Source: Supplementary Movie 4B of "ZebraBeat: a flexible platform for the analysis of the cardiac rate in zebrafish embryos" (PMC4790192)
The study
The authors image the beating hearts of living transgenic zebrafish embryos and develop software that measures heart rate from the images, using either the changing area of the heart chambers or their blood content. They apply it to embryos at different stages, under drugs, and with genetic changes.

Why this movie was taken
It documents a living embryo of nemo (s838), a mutant line from a chemical mutagenesis screen, whose heart rate the authors also measured. The legend gives the stage as 48 hours post-fertilisation. Part A is bright-field and parts B and C are fluorescence; this file is a single green panel, taken to be the GFP channel. kdrl:GFP marks endothelial cells (vessel lining) and endocardial cells (heart lining). The legend also mentions gata1:DsRED, which marks red blood cells in red, but no red is visible in the frames supplied. No clock or scale bar is shown; the frame interval and the microscope used are not stated.

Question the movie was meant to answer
What do the heart and blood vessels look like in a living nemo mutant embryo, and how does the heart move?

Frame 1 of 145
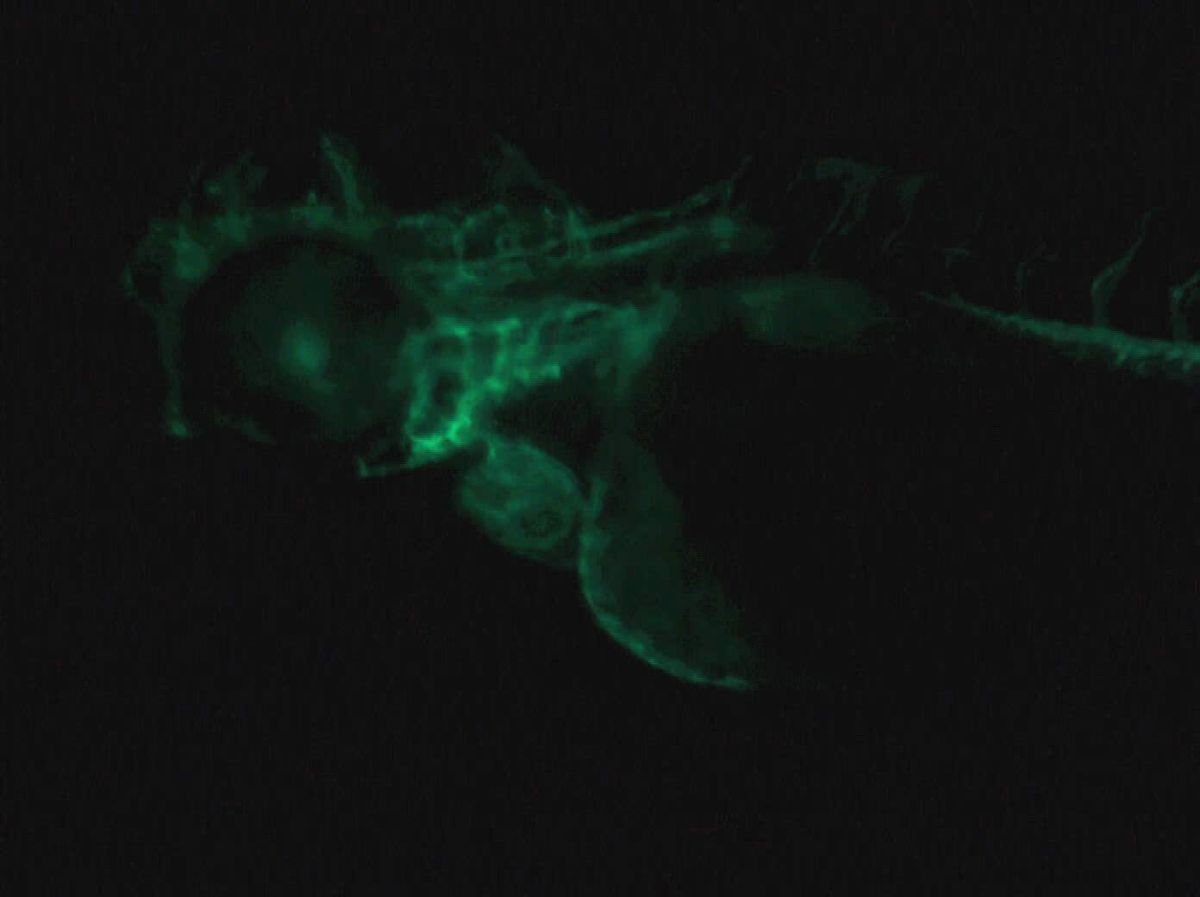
The heart of this living nemo embryo is being followed through its inner lining, because kdrl:GFP marks endocardium and vessel endothelium but leaves the contractile muscle unlabelled. In zebrafish at about two days, myocardium surrounds this thin endocardium. Blood normally returns over the yolk through the common cardinal veins, enters the atrium, crosses the atrioventricular canal into the ventricle and leaves by the outflow tract to the aortic arches. Pacemaker cells at the venous pole start each beat, so the atrium contracts just before the ventricle. Any endocardial movement will therefore report muscle contraction indirectly, and the movie asks whether and how this mutant heart moves.

At this moment the embryo has a patterned vascular tree: endothelium lines head vessels, a strongly labelled arch network behind the eye, and the trunk's axial vessel with intersegmental sprouts. The endocardium forms a hollow sac between the arches and the yolk, joined at its upper end to the arch region, probably by the outflow tract, and enclosing a darker space that is probably lumen. Labelled endothelium along the front of the yolk probably belongs to the venous inflow. The chambers overlap, so I cannot separate them confidently. One frame reveals neither beat phase nor rhythm, and without visible red cells, blood flow remains untested.

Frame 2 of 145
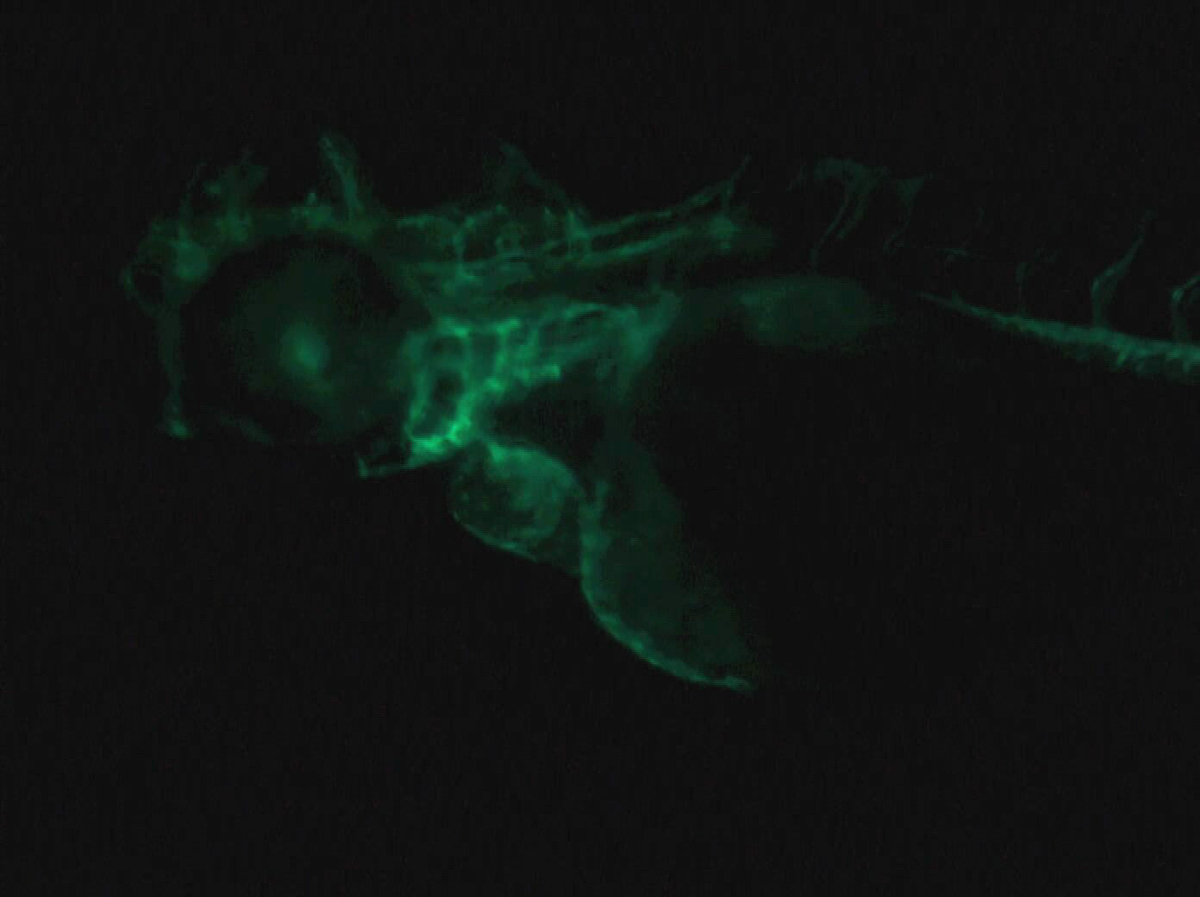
The heart is moving on its own: its lining has changed shape between frames, while the endothelium of the arches, eye and yolk margin stays in place, which argues against a twitch or drift of the whole embryo. The endocardium that filled most of the sac is now gathered into a denser, curved mass at the rear, continuous with the outflow link. The front and lower part has become a dark space edged by a thin labelled rim.

This front region is probably a chamber that has dilated: its lower labelled edge lies nearly half as far again from the chamber's middle as in frame 1, while the kdrl:GFP signal within it has dropped by about a third. A thin lining stretched over a larger lumen would do both. Its place next to the outflow link makes ventricle the better guess, with the dense mass behind probably atrial lining or overlapping walls. Pericardial cavity exposed as the heart shifts remains possible. The dark patch I called probable lumen no longer has its earlier outline, so it changes with heart movement. Two frames show that the heart moves, not its rate, chamber order or whether it ejects blood.

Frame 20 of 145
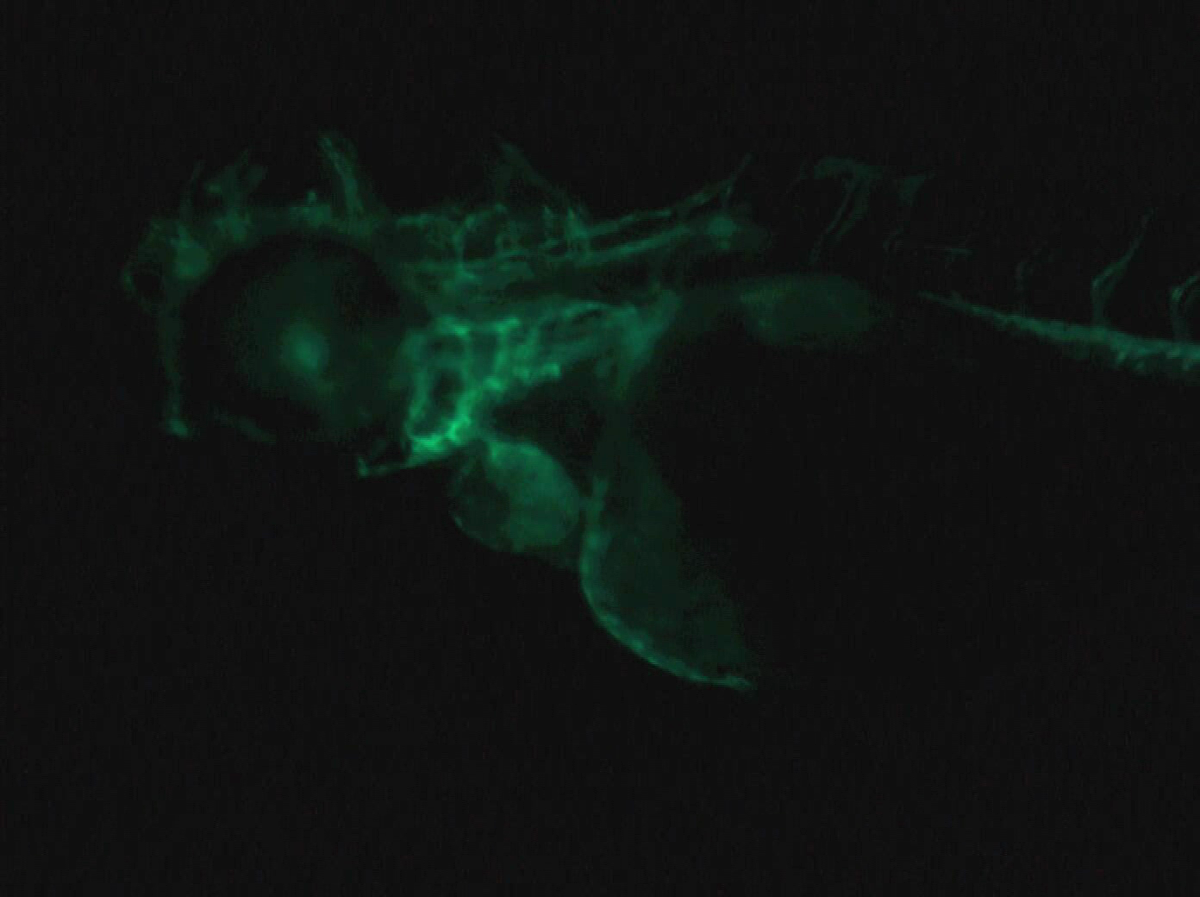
The heart is beating in repeated cycles rather than settling into a new shape. After frame 2, its lining formed a smooth, dense mass touching the yolk margin, loosened into a mottled, notched form, returned to almost its frame-2 shape, then rounded up again. This recurrence fits rhythmic pacemaker-driven contraction of the unlabelled muscle. The file holds each new image for about four or five frames, so these are only four fresh views of the heart; beats could be missed between them, and I take no rate or speed from them.

The rear chamber is now a broad, smooth oval reaching the yolk margin, while the front stays broad and dark and its lower rim has faded. Smooth rounding suggests a chamber distended by filling, and its contact with the yolk margin, near the probable venous inflow, makes atrium plausible. The front space keeps its large size in all four views, so it was not seen contracting here. The upper link of the dense lining toward the outflow tract keeps some ventricular overlap possible, and forward blood flow remains untested.

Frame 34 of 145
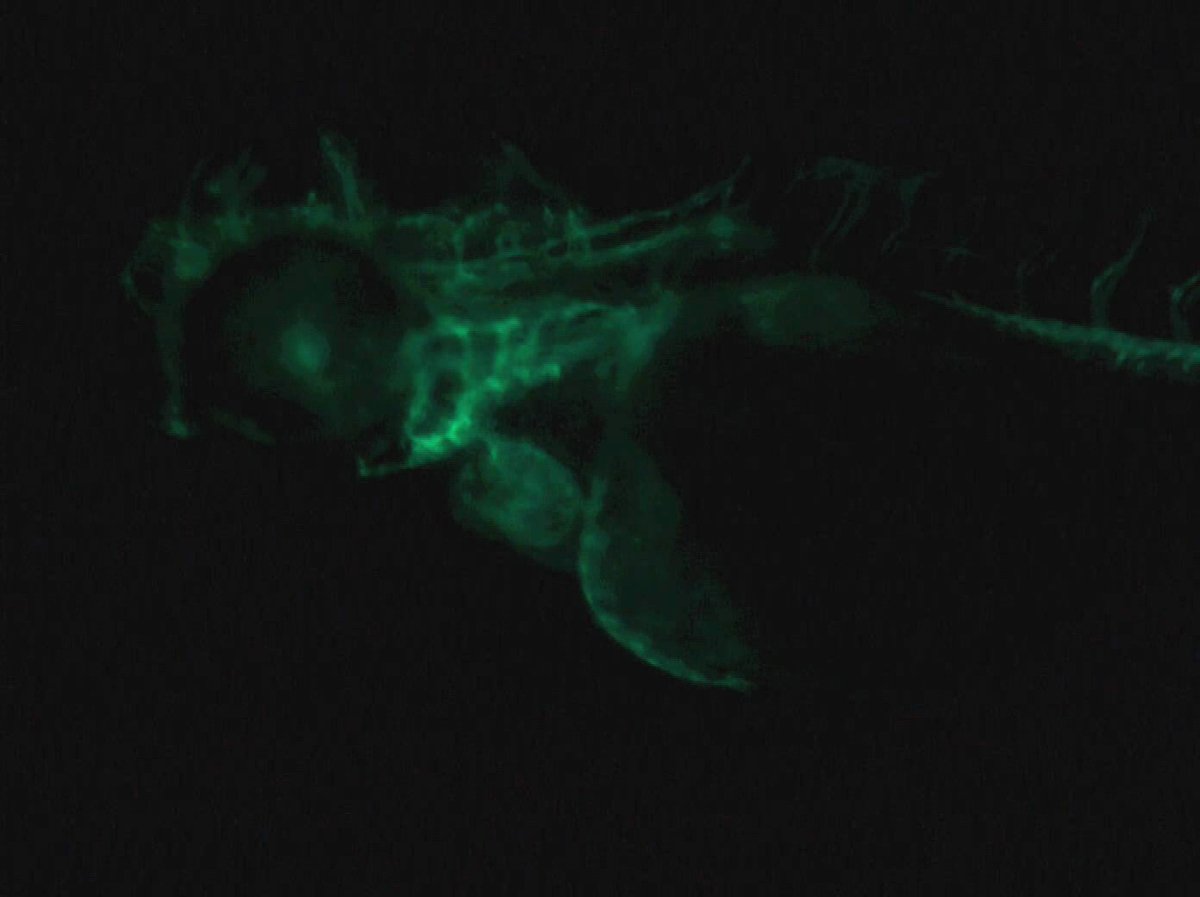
The heart's front chamber has probably contracted while the rear one expanded, the first such reversal since frame 1. In the two views after frame 20, the endocardium drew back into a curved mass beneath the outflow link and a thin labelled rim sharpened around the large dark front space. Now the front lining has pulled in from that outer edge and become dense, so the dark space has almost closed. Behind it, the lining is rounded against the yolk margin around a small dim pocket, probably the lumen of a filled atrium. The shape closely resembles frame 1.

The rim carries kdrl:GFP, which endocardium expresses, so the front space that just shrank is more likely a chamber lumen than exposed pericardial cavity. Its loss of size together with its gain in signal is what a thin lining would do as ventricular muscle squeezes it together. The change lies between two successive images, so neither its speed nor the number of beats it spans can be read. The arch and yolk-margin endothelium stays put, so the motion remains cardiac.

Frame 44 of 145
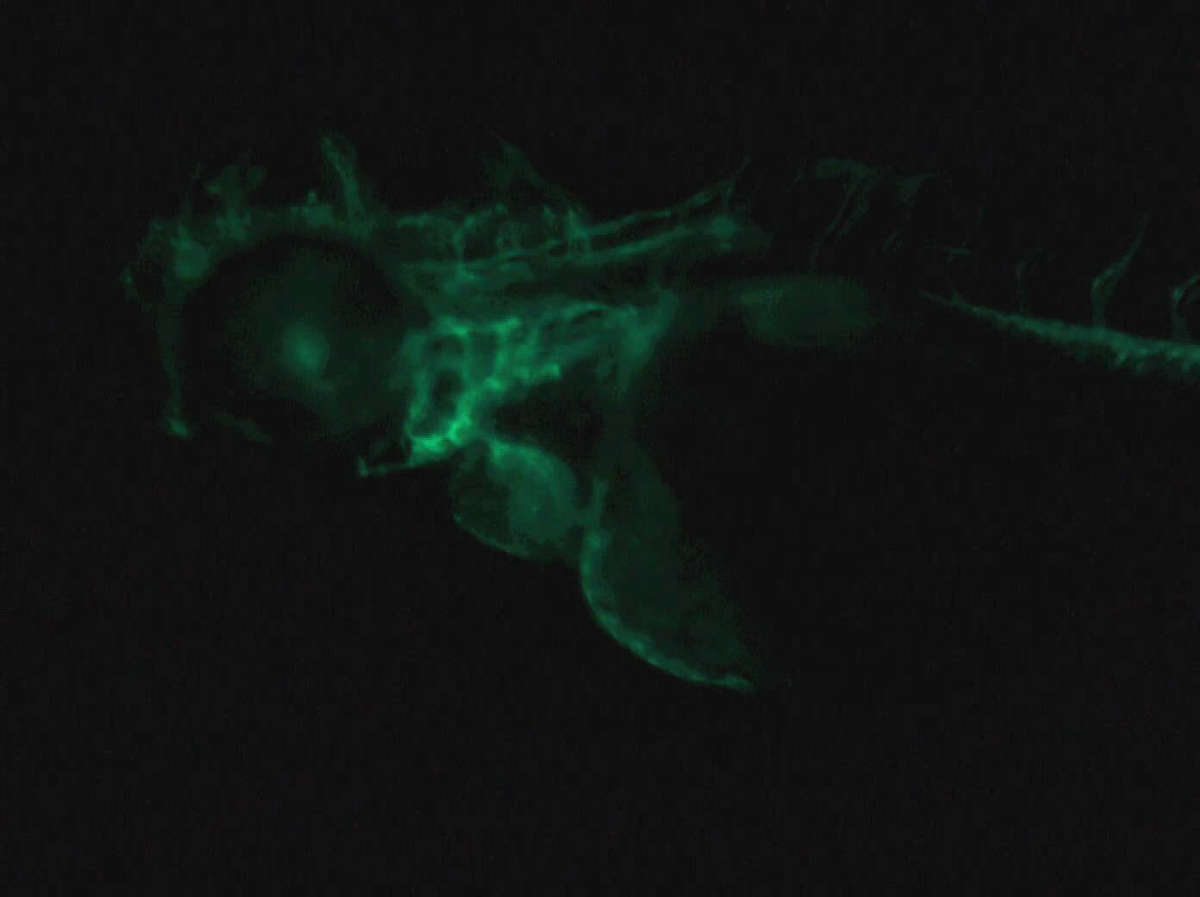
The heart's front chamber has re-expanded from its contracted state, probably as ventricular muscle relaxed. In the view before this one, a lower rim had re-emerged and the front had begun to darken around mottled patches. Now the front space is open and dark behind a thin, sharp kdrl:GFP rim, and its lower edge has moved out by more than a third since frame 34. The intermediate shape could belong to this change or to another beat.

Behind it the endocardium forms a smooth, rounded mass continuous with the outflow link. A gap has opened below it, leaving a narrow labelled bridge to the yolk margin that is probably venous inflow, perhaps pulled as atrial muscle shortens. The dense mass may combine overlapping linings of both chambers, so its links at both ends cannot identify it as the ventricle. The leading edge of the heart barely shifts, whereas its lower front edge moves with the beat, as expected of a chamber wall. If blood enters this chamber, it cannot be seen here.

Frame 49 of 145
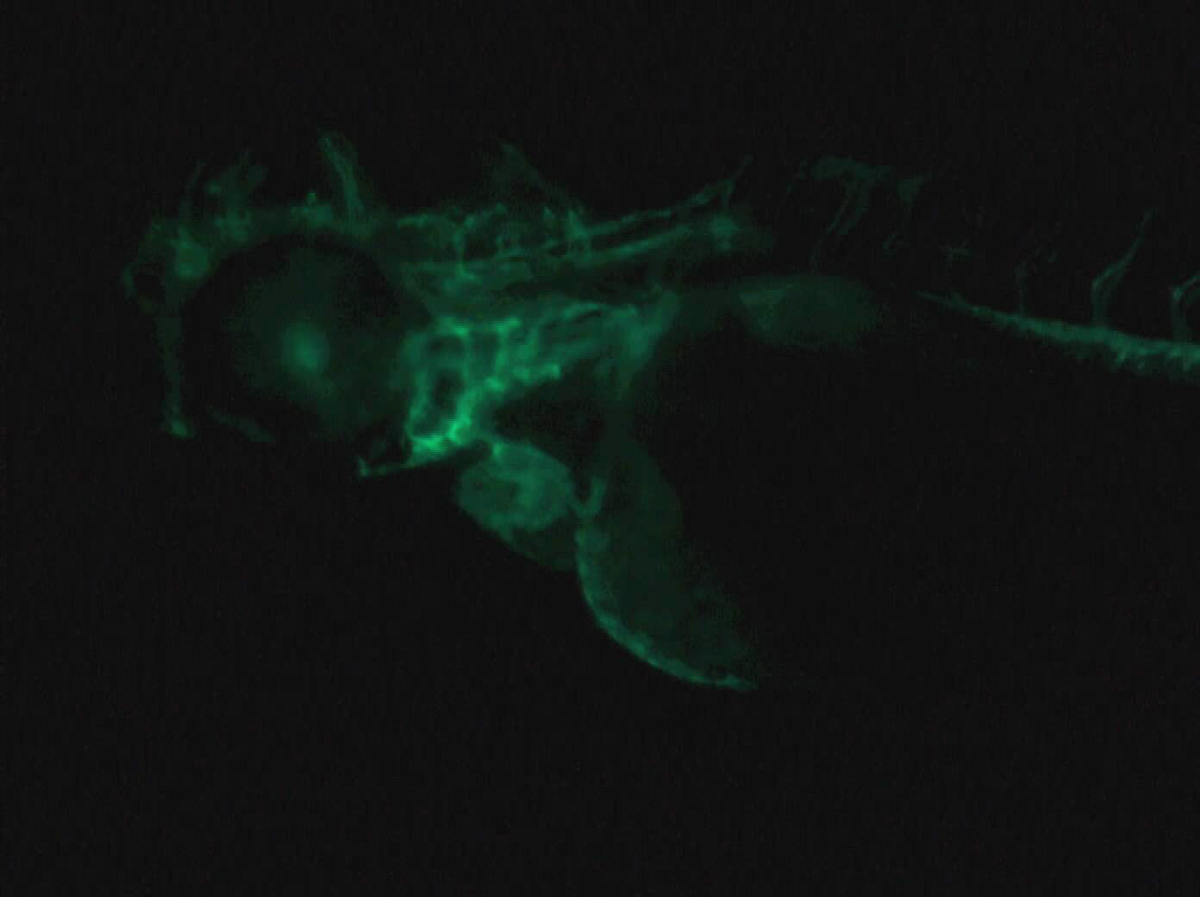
The heart has swung into the opposite phase, with the front chamber drawn in and dense. The lining has left the low front edge and now encloses a much smaller, dimmer pocket, probably the remaining lumen. Its labelled edge lies about a third closer to the chamber's middle than at frame 44, while the kdrl:GFP signal there has risen by about half, as expected if the same lining is gathered over a smaller chamber. Its narrow link to the outflow tract makes ventricle the better guess, so this is probably ventricular systole. The brighter fold at the rear of the pocket may be overlapping chamber walls near the atrioventricular canal.

The lower rear has become a dim wedge, and the link to the yolk margin now forms a sharp V, as if the probable venous inflow were tugged while the heart draws up and away. The wedge is edged by a faint outline that stays where the heart had reached, so it is more likely pericardial cavity than lumen. Ejection remains inferred from shape.

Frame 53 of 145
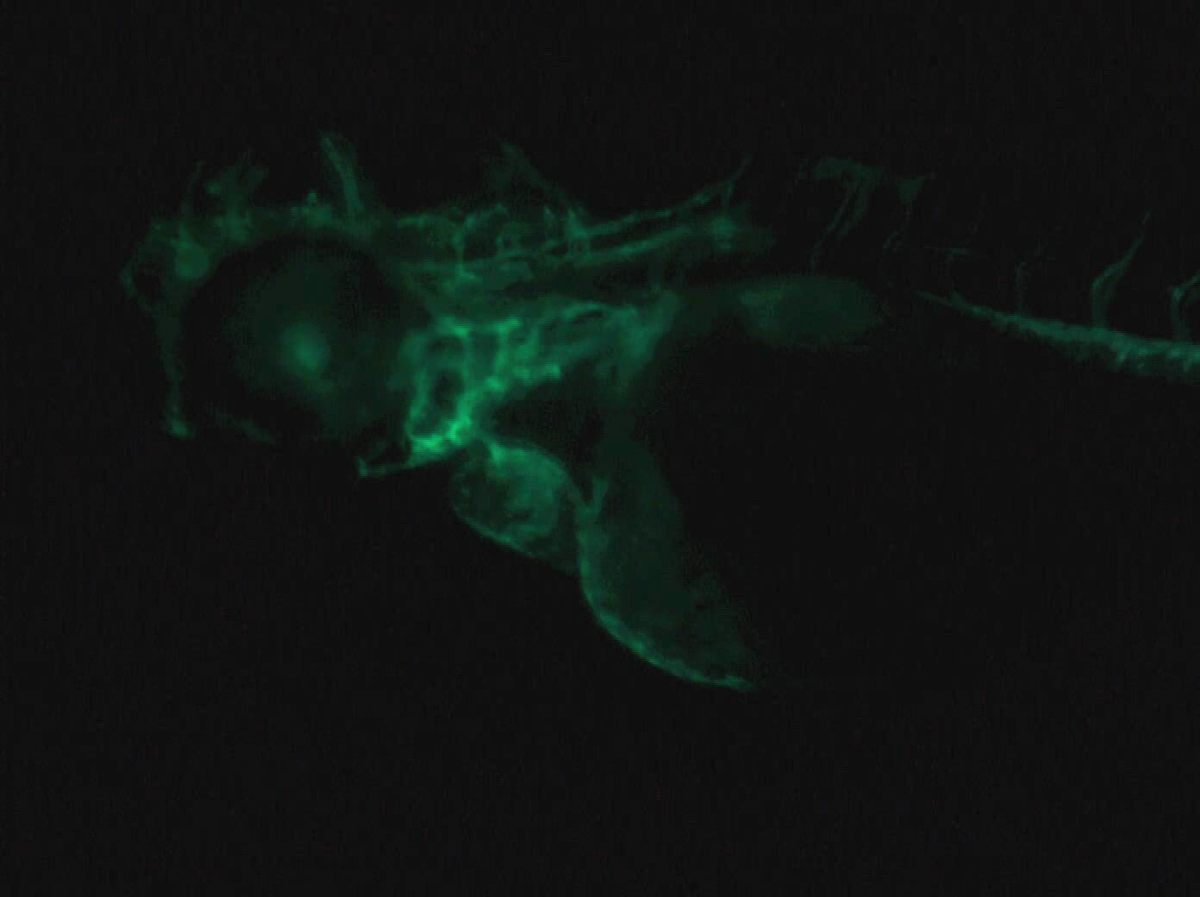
The heart has swung back from its contracted front state, probably because the chamber joined to the outflow tract has relaxed and widened. Its lining has moved out toward the lower front edge, where it forms a thin rim around a large, dark space, while the dense endocardium is now an arc at the rear, running from the outflow link toward the yolk margin. A small dark cleft low in this mass may be residual lumen or a fold between chambers. If the front chamber is the ventricle, this is diastole following the contraction I inferred at frame 49.

The link to the probable venous inflow has become a straighter, longer strand, so the rear of the heart still pulls on this attachment. The rim appears as the front lining moves out, which fits stretched endocardium lying close to the pericardial wall; light scattered onto the wall could add to it. Frames 49 and 53 are two successive images, so the speed of relaxation cannot be read, and entry of blood remains unproven.

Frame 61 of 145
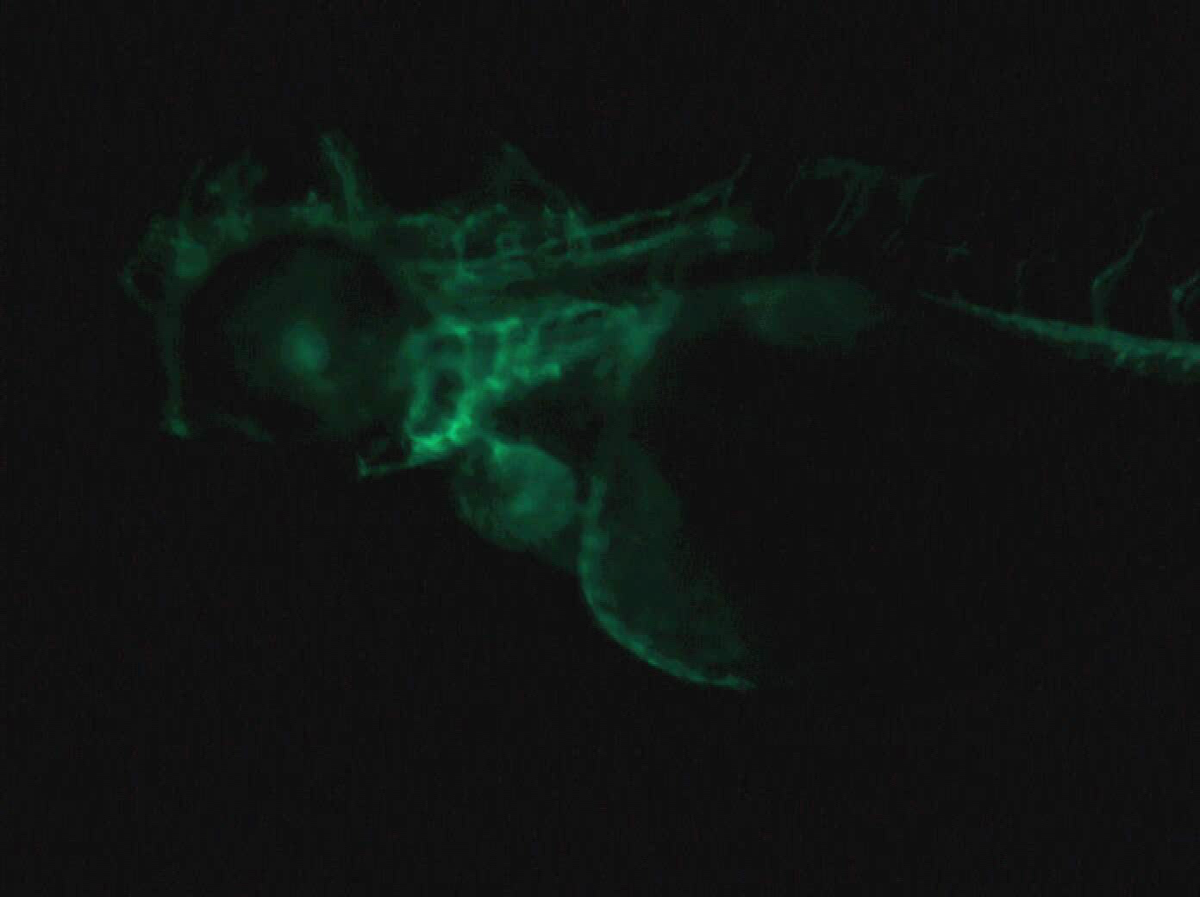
The heart's rear chamber has probably relaxed and refilled. Its endocardium has rounded from a dense arc into a smooth oval, and the strand to the probable venous inflow has shortened to a small bridge as the chamber swelled back toward the yolk margin, as expected if blood enters an atrium whose muscle has stopped pulling. The same image is then held through this frame, so its stillness is not evidence of a resting or slow filling phase.

The brighter centre is probably where linings of the two chambers overlap, perhaps near the atrioventricular canal. The front stays fairly broad but is slightly drawn in and faintly mottled, and its rim has faded. A stationary pericardial wall should not lose its signal, so the sharp rim is more likely moving endocardium, though scattered light or focus could contribute. Filling is inferred from shape, not from visible blood.

